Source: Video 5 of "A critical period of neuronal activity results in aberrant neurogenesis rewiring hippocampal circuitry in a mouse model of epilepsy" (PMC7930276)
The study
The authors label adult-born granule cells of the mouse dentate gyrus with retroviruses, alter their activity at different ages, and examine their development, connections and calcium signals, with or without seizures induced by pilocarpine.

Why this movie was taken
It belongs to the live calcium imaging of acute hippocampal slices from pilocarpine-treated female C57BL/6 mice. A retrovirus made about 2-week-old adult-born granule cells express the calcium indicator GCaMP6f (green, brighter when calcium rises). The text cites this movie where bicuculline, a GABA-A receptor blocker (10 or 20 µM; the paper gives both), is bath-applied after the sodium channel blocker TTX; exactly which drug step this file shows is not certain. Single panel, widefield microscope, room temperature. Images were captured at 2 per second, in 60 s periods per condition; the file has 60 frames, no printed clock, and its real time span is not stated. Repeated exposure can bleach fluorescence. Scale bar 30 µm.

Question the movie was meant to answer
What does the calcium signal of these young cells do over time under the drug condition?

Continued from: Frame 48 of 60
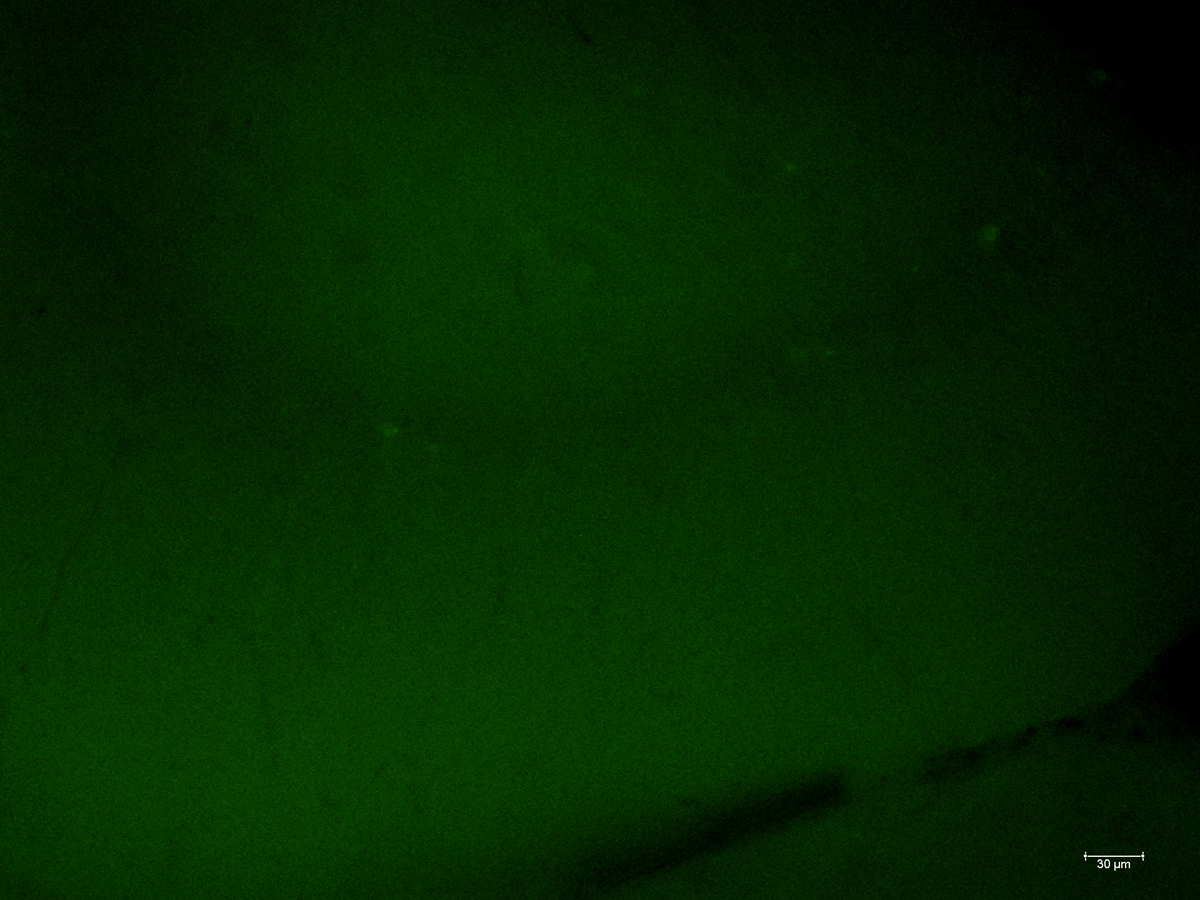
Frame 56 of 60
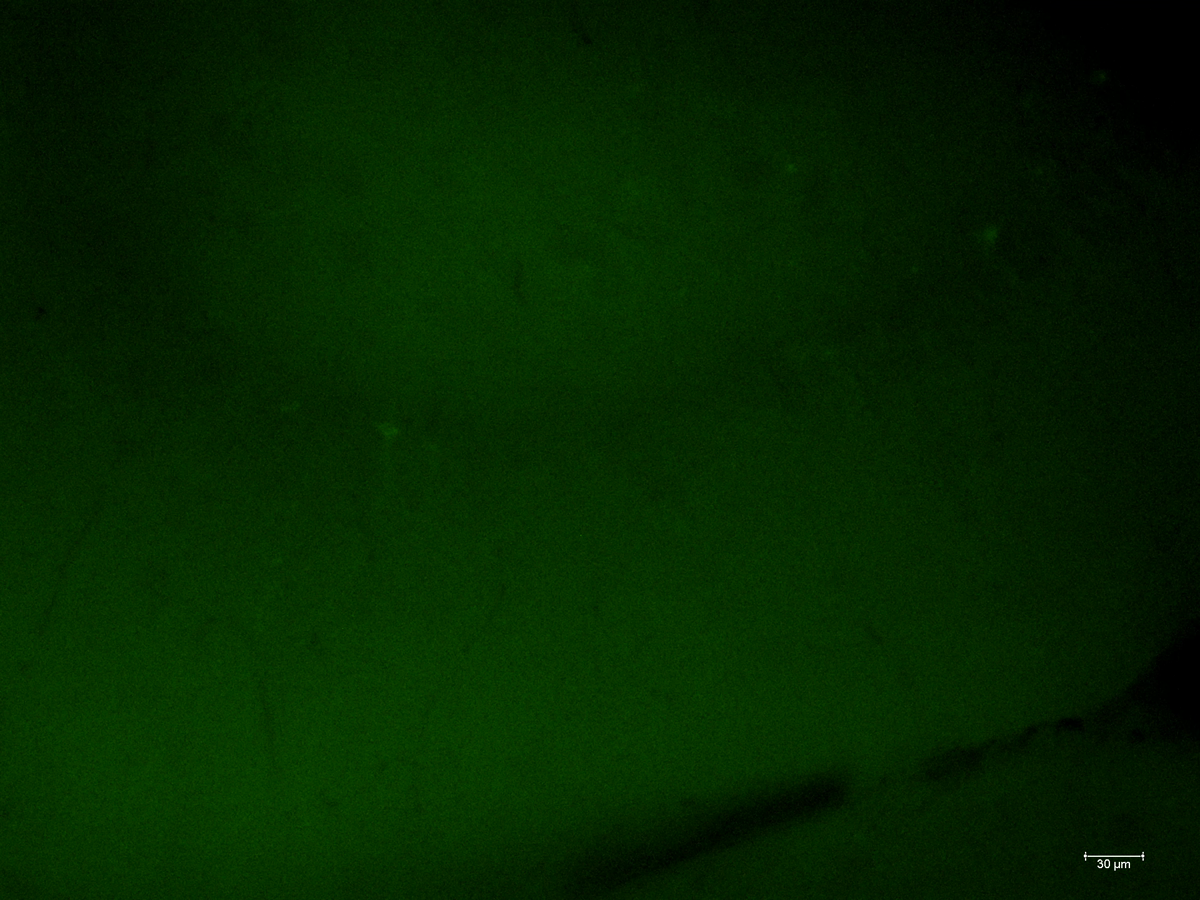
The young granule cells stay at low calcium almost to the end of the recording: the soma beside the dark band, its faint neighbours and the cell nearer the tissue edge show no rise and decay in GCaMP6f. The first cell's probable dendrite is a little easier to follow, but it varies between neighbouring frames and the surrounding tissue has dimmed, so this is not evidence of dendritic calcium entry.

The quiet so far lasts about 28 seconds at two images per second or about 55 if every second image of a 60 s period was kept. The other recordings checked from this series also hold close to 60 frames (57 to 61), which fits files that each show one whole period at about one image per second, though it does not prove it. The longer span would make infrequent large transients less likely, but coarser sampling could miss brief ones. Either way, the cells show sustained quiet, compatible with losing both spikes and GABA-A drive, but this movie alone cannot assign the quiet to bicuculline.

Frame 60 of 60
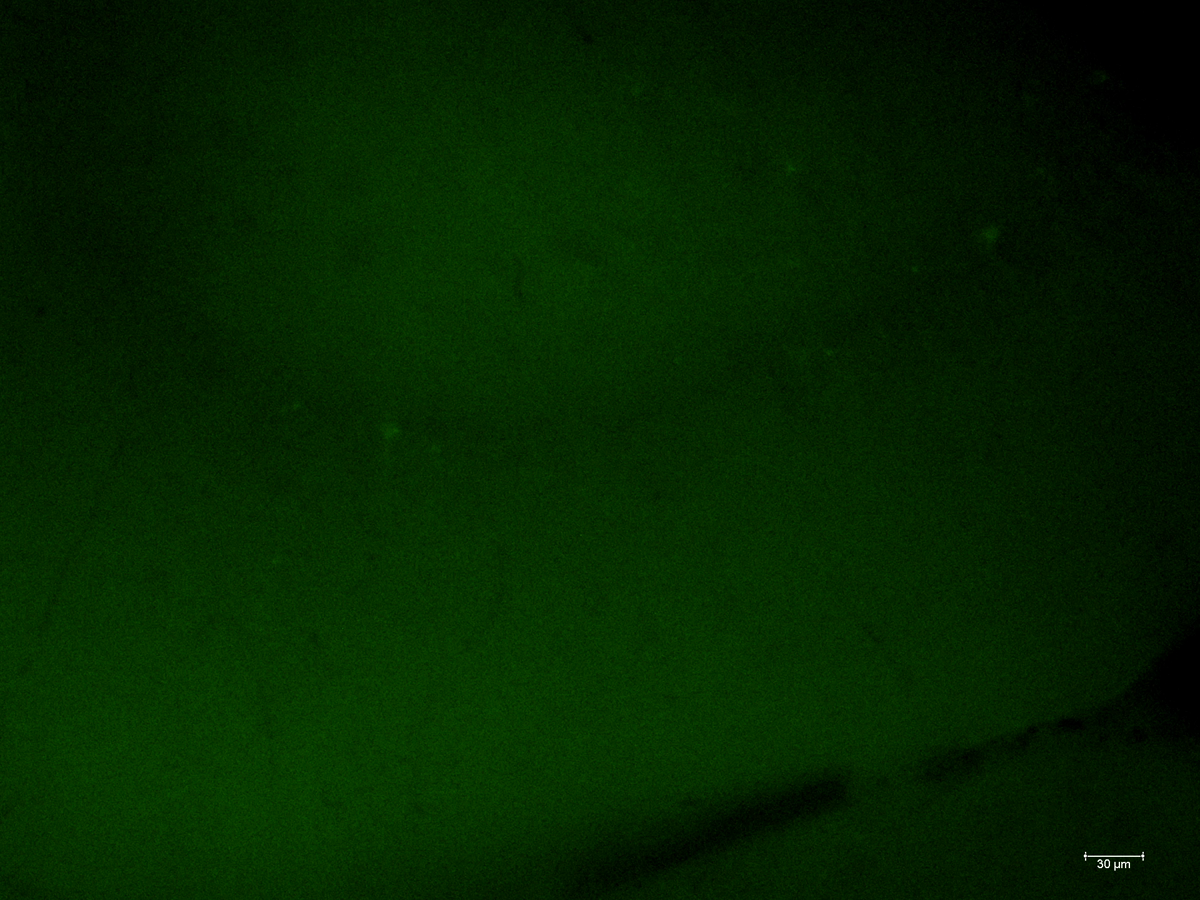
The young granule cells end the recording as they began it, with no calcium transient. The soma beside the dark band, its fainter neighbour along the band and the cell nearer the tissue edge hold a low GCaMP6f signal, and other faint spots vary only within frame-to-frame flicker. The first cell's probable dendrite is harder to follow at the end, but too weak to read as a fall in calcium.

Across the whole movie, no cell shows a large calcium rise, and neither main soma loses signal relative to its surroundings. Their quiet says little about the drugs, because these two cells also give no large transient in the paper's Movies 4 and 6 of the same field. The neighbour is more telling: it brightens strongly in both of those recordings but stays low here, so it is excitable, and this condition or this interval finds it silent. If both drugs are present, the simplest guess is that, without spikes or depolarizing GABA, its voltage-gated calcium entry stays low and extrusion keeps pace. Assigning that to bicuculline would need the drug step of each recording and a comparison with TTX alone.

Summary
Two-week-old adult-born granule cells can admit calcium through voltage-gated channels when spikes, glutamate or, as known from other work, still-depolarizing GABA excite them. TTX blocks sodium spikes and bicuculline blocks GABA-A receptors, so both drugs together should remove two major drives while sparing other channels and internal stores. GCaMP6f reports the resulting calcium.

From frame 1 to frame 60, about 30 s at two images per second or 60 s if every second image was kept, the visible young cells stayed quiet. The soma beside the dark band, probably part of the granule cell layer, its fainter neighbour about 24 µm along the band, and the soma nearer the tissue edge kept a faint signal with no rise and decay. The first soma's probable dendrite, reaching about 30 µm toward the molecular layer, only flickered. The surrounding tissue dimmed throughout, fastest early, including where no labelled cells were visible, so bleaching is the likely cause; the two main somata did not fall relative to it. Calcium was probably held low by weak entry and steady extrusion, but that balance is inferred.

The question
Under whichever drug step this is, the young cells' calcium signal stays low and flat: frames 1, 8, 32, 48 and 60 show the same somata with no large transient, no synchronous event and no loss beyond shared dimming. The movie answers the descriptive question clearly for large somatic events, but only partly for calcium overall, because small, dendritic or very brief events could be missed.

The paper's Movies 4 and 6 show the same field and sharpen the answer. In Movie 4 the neighbour is bright at the start, falls silent, then rises around frame 23 and stays high for about 30 frames. In Movie 6 it fires a double transient lasting about eight frames. A further cell at the tissue edge also brightens for a few frames in Movie 4 and decays from a bright state at the start of Movie 6. In this movie all of them stay low, and a rise even a quarter as large as the one in Movie 6 would have stood out in the neighbour. Those two cells can therefore respond, and their silence here contrasts with other recordings of the same slice. The two main somata are weaker evidence, since they show no large transient in any of the three. The drug and the order of each recording are not known here, and one period can be silent by chance, so the contrast fits drug suppression but does not show that bicuculline caused it. A labelled sequence of baseline, TTX, TTX with bicuculline, and washout would be needed.

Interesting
First, the young cells are not alike. In Movies 4 and 6 the neighbour fires strongly while the first soma, about 24 µm away, shows no matching transient. Large calcium events may then belong to single cells, driven by local input or intrinsic channels, rather than to a wave shared by the cohort. Confidence is moderate. Recording from both cells while imaging would test it.

Second, the probable dendrites of both main somata leave on the outer side of the curved band. The granule cell layer curves around the hilus, so these are more likely normal apical dendrites than the hilar basal dendrites that other work links to epilepsy (PMC10017466). Confidence is moderate. A filled cell with Prox1 and nuclear staining would decide.

Third, faint spots persist inside the curve, in the probable hilus (frames 1, 32, 48 and 60). They could be ectopic newborn granule cells, known after pilocarpine, or infected glia or autofluorescent debris. The clearest one is smaller than the main somata and gives no transient in this movie or in Movies 4 and 6, which leans toward debris or a process. Confidence is low. Staining for Prox1, doublecortin and glial markers, plus an uninfected slice, would test this.

